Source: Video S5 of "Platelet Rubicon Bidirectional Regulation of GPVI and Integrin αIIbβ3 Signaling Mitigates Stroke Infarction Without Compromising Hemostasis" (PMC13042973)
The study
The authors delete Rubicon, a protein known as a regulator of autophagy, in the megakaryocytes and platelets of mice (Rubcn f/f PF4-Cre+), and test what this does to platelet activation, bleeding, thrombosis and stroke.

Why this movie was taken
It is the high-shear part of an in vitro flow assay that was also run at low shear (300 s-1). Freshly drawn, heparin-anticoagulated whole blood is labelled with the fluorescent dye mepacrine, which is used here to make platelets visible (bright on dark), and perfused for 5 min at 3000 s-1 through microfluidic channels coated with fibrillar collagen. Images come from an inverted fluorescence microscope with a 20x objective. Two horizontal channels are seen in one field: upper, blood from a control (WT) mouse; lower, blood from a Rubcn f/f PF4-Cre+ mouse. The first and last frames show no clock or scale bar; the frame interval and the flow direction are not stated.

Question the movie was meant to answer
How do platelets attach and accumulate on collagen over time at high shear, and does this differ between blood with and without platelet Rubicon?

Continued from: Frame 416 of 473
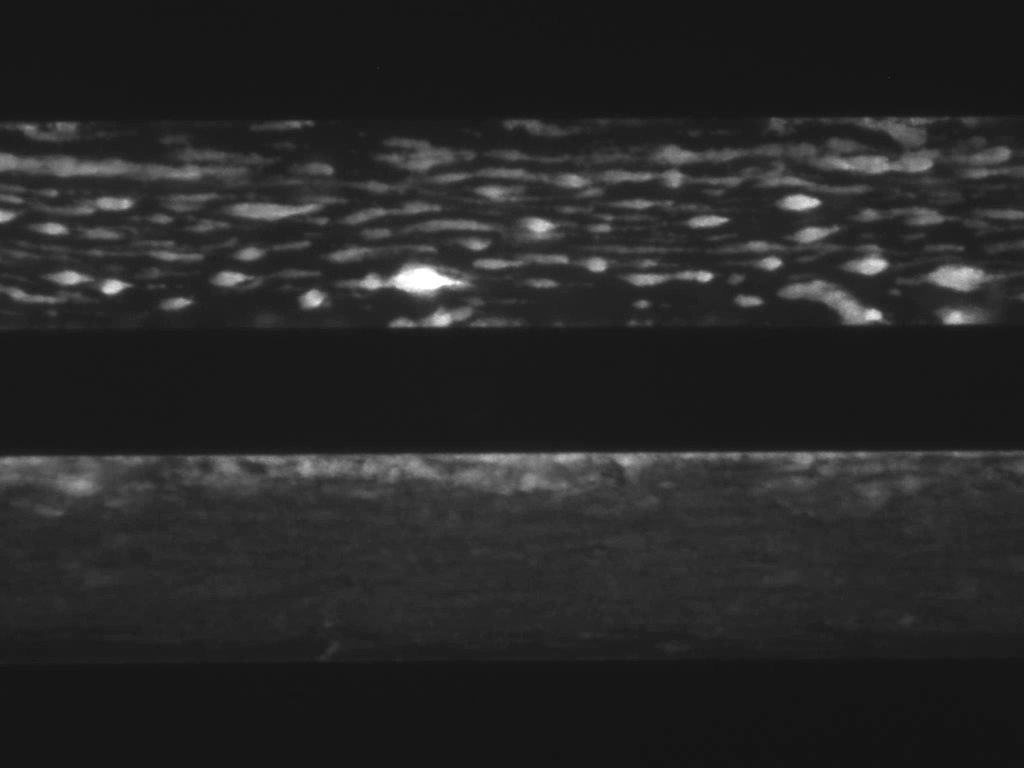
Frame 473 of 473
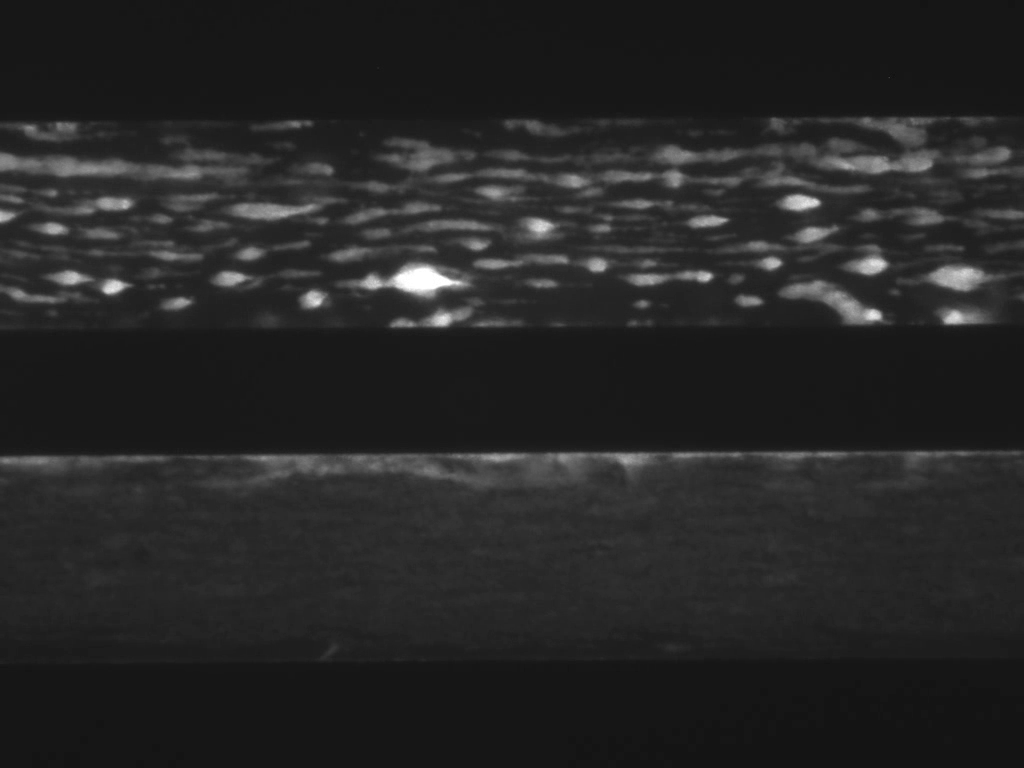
The Rubicon-deficient channel ends by losing most of its remaining wall-side platelets. The far-upstream cluster gives way to a brighter, more compact patch closer to the wall, which holds for about ten frames and then goes within two or three. Renewed capture or tightening probably came before its anchorage failed, though lifting out of focus is possible. Hazy platelets near the downstream end fade more gradually, and the floor's mepacrine signal falls slightly further through thinning or dye loss; control deposits do not fade, so bleaching is unlikely. Only the mid-wall band clearly persists, dimmer and narrower, its free edge drawn into an oblique strand by drag, perhaps with contraction.

Control blood starts to move again at about frame 433: single cells that were drifting speed up severalfold or more, and the channel brightens slightly, but the old spindles stay put and few platelets are added. Their final advantage, about twice the Rubicon-deficient signal, therefore follows a long near-standstill. In this pair, Rubicon-deficient platelets were captured and built dense aggregates, then lost them; the sparse endpoint alone would misread this as failed adhesion. Weak cohesion or anchorage without Rubicon is possible, but aggregate bulk, collagen coating and above all unequal flow remain alternatives.

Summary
Shear-unfolded von Willebrand factor on collagen probably catches platelets through GPIb; GPVI and integrin signalling then let them hold and recruit others. No clock is shown, so times are frame numbers. Labelled blood enters both channels together at 6. By 46, platelets deposit on both, with about 60% of the control signal in Rubicon-deficient blood. Aggregates grow and merge through 91–150, and the Rubicon-deficient ones catch up by 121 and then pass control. Control growth stops abruptly at about 156: aggregates recoil upstream and slim, probably because flow falls. By about 256 single control cells only crawl, and they speed up again at about 433. Rubicon-deficient aggregates keep thickening to twice the control signal at 234; their sheet then tears and condenses (234–237), and by 262 the large masses are gone. A dim, streaked, mepacrine-positive floor remains. Partial recapture by 380 is largely lost by 415, and at 473 little but a wall-side band stays distinct.

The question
The movie answers this partly. Platelets attach as scattered deposits (46), then build flow-aligned aggregates mainly at occupied sites (91–150). Without Rubicon, early coverage is lower although blood arrives at the same time, but later growth is at least as fast (60–150). The comparison is fair only until about 156. After that control blood slows and nearly stops, so control aggregates keep their platelets without sustained high shear, while Rubicon-deficient ones grow bulkier and face continuing, perhaps rising, drag. Their tearing and loss (220–262) are real, but the contrast with control cannot be read as a stability defect caused by missing Rubicon. The endpoint would record less deposition and miss both the earlier growth and the stopped control. In the companion low-shear movies, the large Rubicon-deficient aggregates stay in place, so any weakness would have to appear under high drag. There is one channel per genotype, and collagen was patchy.

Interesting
1. Rubicon-deficient platelets moved as cohesive blocks and left a mepacrine-positive floor (220–262). The break may run between a collagen-bound layer and upper layers, so the weak point would be anchorage between layers. I am moderately sure. Confocal stacks with two-colour platelets added in sequence, plus measured αIIbβ3 activation and P-selectin by layer, would test it.

2. The last two Rubicon-deficient masses sped up together from about 256 and left at 262, just as control cells slowed almost to rest. Flow may have shifted between channels that share a pump, or the timing may be chance. My confidence is low to moderate. Pressure and flow recordings in each channel, and control aggregates of equal bulk under the same drag, would separate this from a Rubicon effect.

3. Control aggregates recoiled upstream and slimmed from about 156. In other work, stopping flow speeds clot contraction, and loss of drag may add elastic recoil [PMC7596481]. I am fairly sure that flow fell, but less sure which process dominates. Stopping flow on purpose, with and without myosin inhibition, in both genotypes would test it.

